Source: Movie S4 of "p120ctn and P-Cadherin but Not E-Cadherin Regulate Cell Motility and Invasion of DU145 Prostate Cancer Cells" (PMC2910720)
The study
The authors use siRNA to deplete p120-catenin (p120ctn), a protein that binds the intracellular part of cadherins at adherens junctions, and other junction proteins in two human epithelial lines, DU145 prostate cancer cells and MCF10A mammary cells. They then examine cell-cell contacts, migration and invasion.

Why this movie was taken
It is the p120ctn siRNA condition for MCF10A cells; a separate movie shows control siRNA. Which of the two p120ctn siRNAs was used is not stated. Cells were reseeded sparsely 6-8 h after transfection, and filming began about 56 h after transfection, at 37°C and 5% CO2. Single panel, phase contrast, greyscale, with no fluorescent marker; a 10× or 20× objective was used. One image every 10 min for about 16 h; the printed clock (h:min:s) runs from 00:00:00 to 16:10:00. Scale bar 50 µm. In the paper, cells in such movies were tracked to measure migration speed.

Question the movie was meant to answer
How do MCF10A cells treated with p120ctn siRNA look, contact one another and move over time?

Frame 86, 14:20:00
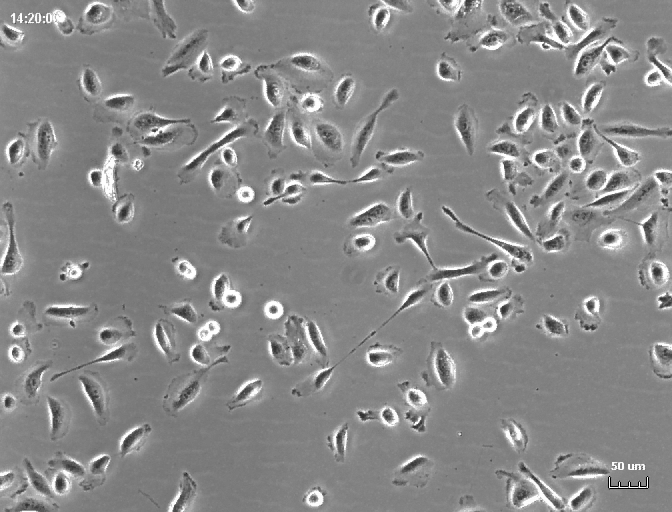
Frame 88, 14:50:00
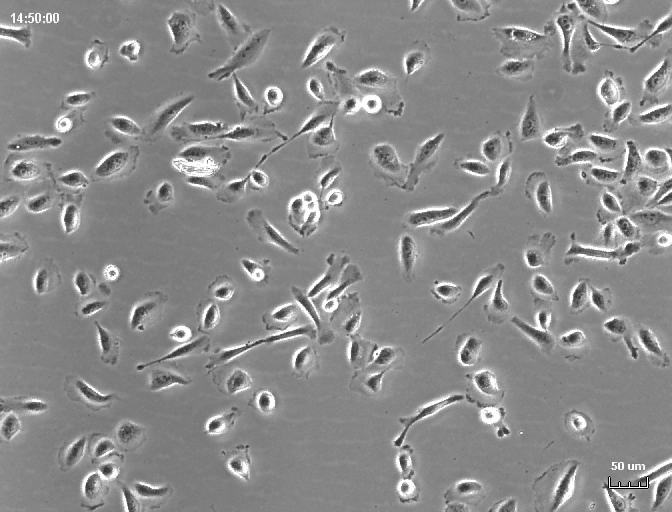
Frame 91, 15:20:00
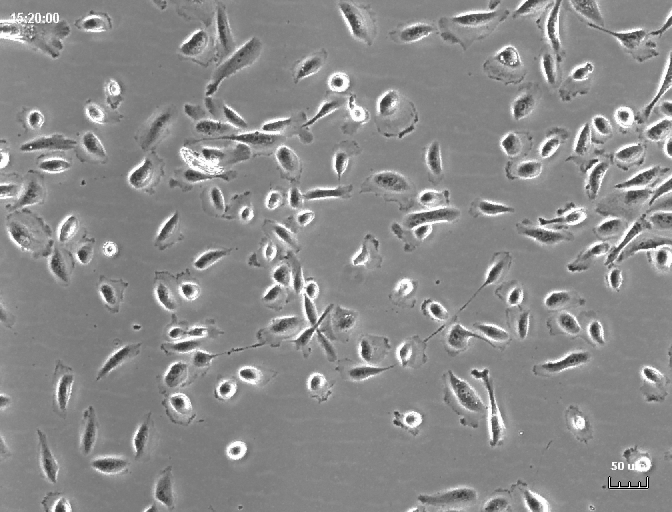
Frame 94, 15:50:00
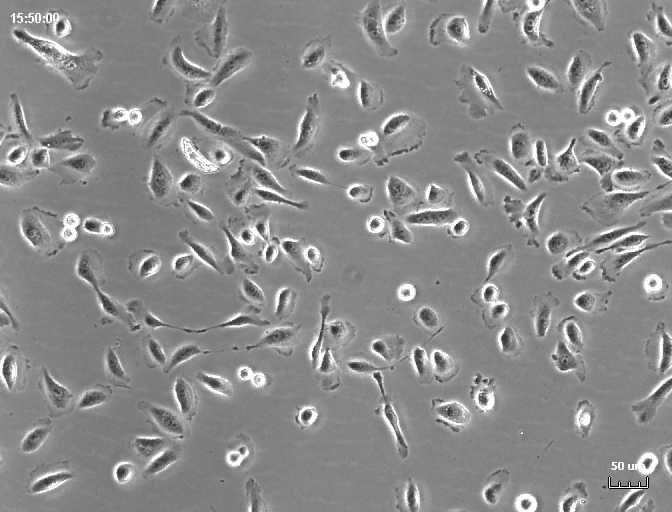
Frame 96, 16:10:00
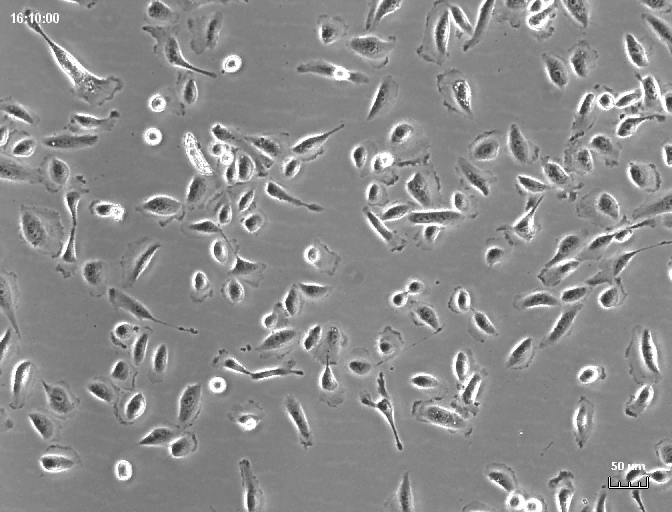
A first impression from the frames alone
A neighbouring cell may capture and tow the remains of a dying cell. Seen: a bright rounded cell sprouts irregular lobes at 14:10-14:20 and shrinks to a small granular ball by 14:50, allowing for the whole-field jump. It stays roughly in place at 15:10-15:20. From 15:40 a bright ball at about that position sits on one end of a dark, elongated cell. At 15:50 and 16:10 the ball and cell are still together and have moved by tens of micrometres, while the nearby striated body barely moves. Known: epithelial cells can act as non-professional phagocytes of apoptotic neighbours. Inference: the migrating cell has bound, and may be starting to engulf, the dead cell. The earlier notes stop at cell death and do not follow the ball to this partner. A respreading cell or an unrelated rounded cell could look similar.

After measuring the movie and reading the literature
Rounded cell travels beside a crawling neighbour
In one event, a rounded cell came to lie against a migrating neighbour and the two moved together for 40 minutes, but whether it was dead, attached or being towed was not tested, and there is no sign that it was being eaten.

Three tests that the first reading needs cannot be run here: a death marker, proof of attachment, and a capture rate with replicates. What follows is one event.

The ball is a single object from 14:10 to 16:10, including across the field shift and missing image between 14:30 and 14:50. At about 15:30 it meets a separate dark cell, and in the next 40 min the ball moves 37.5 um and the cell 50.5 um in nearly the same direction. That part of the observation is right.

The ball's history weakens the rest. At 12:40-12:50 the site holds a migrating spindle cell with a long trailing thread; at 13:00 a ball lies at its leading end. The ball keeps an outer radius of 7-9 px for over three hours, so it does not shrink. Flat dark skirts or arms come and go before the lobes of 14:20, so those lobes are a poor sign of death. It steps 22.6 um per image before 14:30 (20.4 without the doubtful 13:20-13:30 link) and 10.4 um after contact.

Joint movement also starts before visible contact, from 14:50 (cosines 0.83-0.98). An unseen process or parallel crawling could explain this. Few other tracked cells moved with the ball (0 of 12, then 1 of 13), but that tracker missed the partner itself, so the comparison is weak. The bright ring is intact in the last image, so engulfment is not shown.

Against a live passenger: after 14:50 no protrusions are seen, it neither respreads nor divides, and it ends brighter and more granular. Of 17 rounded objects followed in the two MCF10A movies, 3 divided, 2 respread at least partly, 2 were granular clumps kept on a cell, 1 died uncarried, 2 left the field, 6 were unclear, and 1 is the target. Ball-and-cell pairs thus have live and probably dead causes, in equal small numbers, and occur with control siRNA too. In the DU145 p120ctn movie 0 of 2 balls was carried.

The source paper's MCF10A figures (1, 2, 8), Figs 9 and S2, and the passages read show nothing of this. The nearest work opened is the zebrafish study in which p120-catenin supports clearance and pushing of apoptotic cells; dragging of corpses by astrocytes is also published. I put a live rounded cell at about 55%, a dead passenger at about 33%, and chance at about 10%.

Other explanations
(a) The ball died around 14:30-14:50 and was then held and carried by the neighbour: about 33%; engulfment under way, under 5%. For: 40 min of contact, aligned steps, distance falling from 31 to 13 px, smooth then granular look, 2 of 17 rounded objects are clumps kept on cells, one of them in control. Against: constant size, intact ring, aligned motion before visible contact.
(b) Independent crawling or drift in the same direction by chance: about 10%. For: the ball moved on its own before, and alignment precedes contact. Against: eight aligned steps; 0 of 12 and 1 of 13 other tracks matched, in a weak test.
(c) Asynchronously respreading sister cells: about 1% here, since two separate bodies converge and no division is seen. It does explain one look-alike in main, frames 85-91, and probably the control case at 35-44.
(d) Field shift, flow or wrong identity after 14:10: about 1%.

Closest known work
Nearest: PMC13522565 (opened, passages): zebrafish epithelium clears apoptotic cells with cups and pushing 'epithelial arms'; p120-catenin depletion blocks arms, lowers target speed and reduces clearance. Same: epithelial cells moving dead cells, same protein. Differs: verified apoptotic targets, in vivo tissue, and the opposite expectation for p120 loss.
PMC3312890 (opened, passages): cultured astrocytes adhere to corpses, drag them to the cell body and engulf them, with TUNEL, confocal and TEM proof. Differs: astrocytes did not migrate.
PMC6695441 (opened, passages): 21 normal cell lines can phagocytose. No migrating carrier in the passages read.
PMC3022573 (opened, passages): cultured mouse mammary epithelial cells ingest apoptotic but not live thymocytes, needing MerTK. No towing.
PMC4072770 (not opened; abstract opening): MCF10A with inhibited Arp2/3 attach poorly and make amoeboid protrusions; a loose parallel.
Left as new: only one undiagnosed example of joint movement on a dish; no new mechanism.

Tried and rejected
Field-shift check: jumps at 1-2, 51-52 and 87-88 only; none over 3 px after 88. Automatic ring linking broke the target track at 81, 87 and 91, so its positions were placed by hand and refined by centroid; long tracks on the printed clock were discarded. Dust and striated-body drift tests not used (different specks picked; the body is moved by cells). Mitosis or shrinkage of the ball: not seen. Co-motion null: run, but failed its positive control because it did not recover the partner. Fate census of 17 rounded objects: done by eye on windows fixed at the last tracked position, 6 unclear, so not a rate. p120ctn-versus-control capture rate: not possible with one movie each and no death marker.

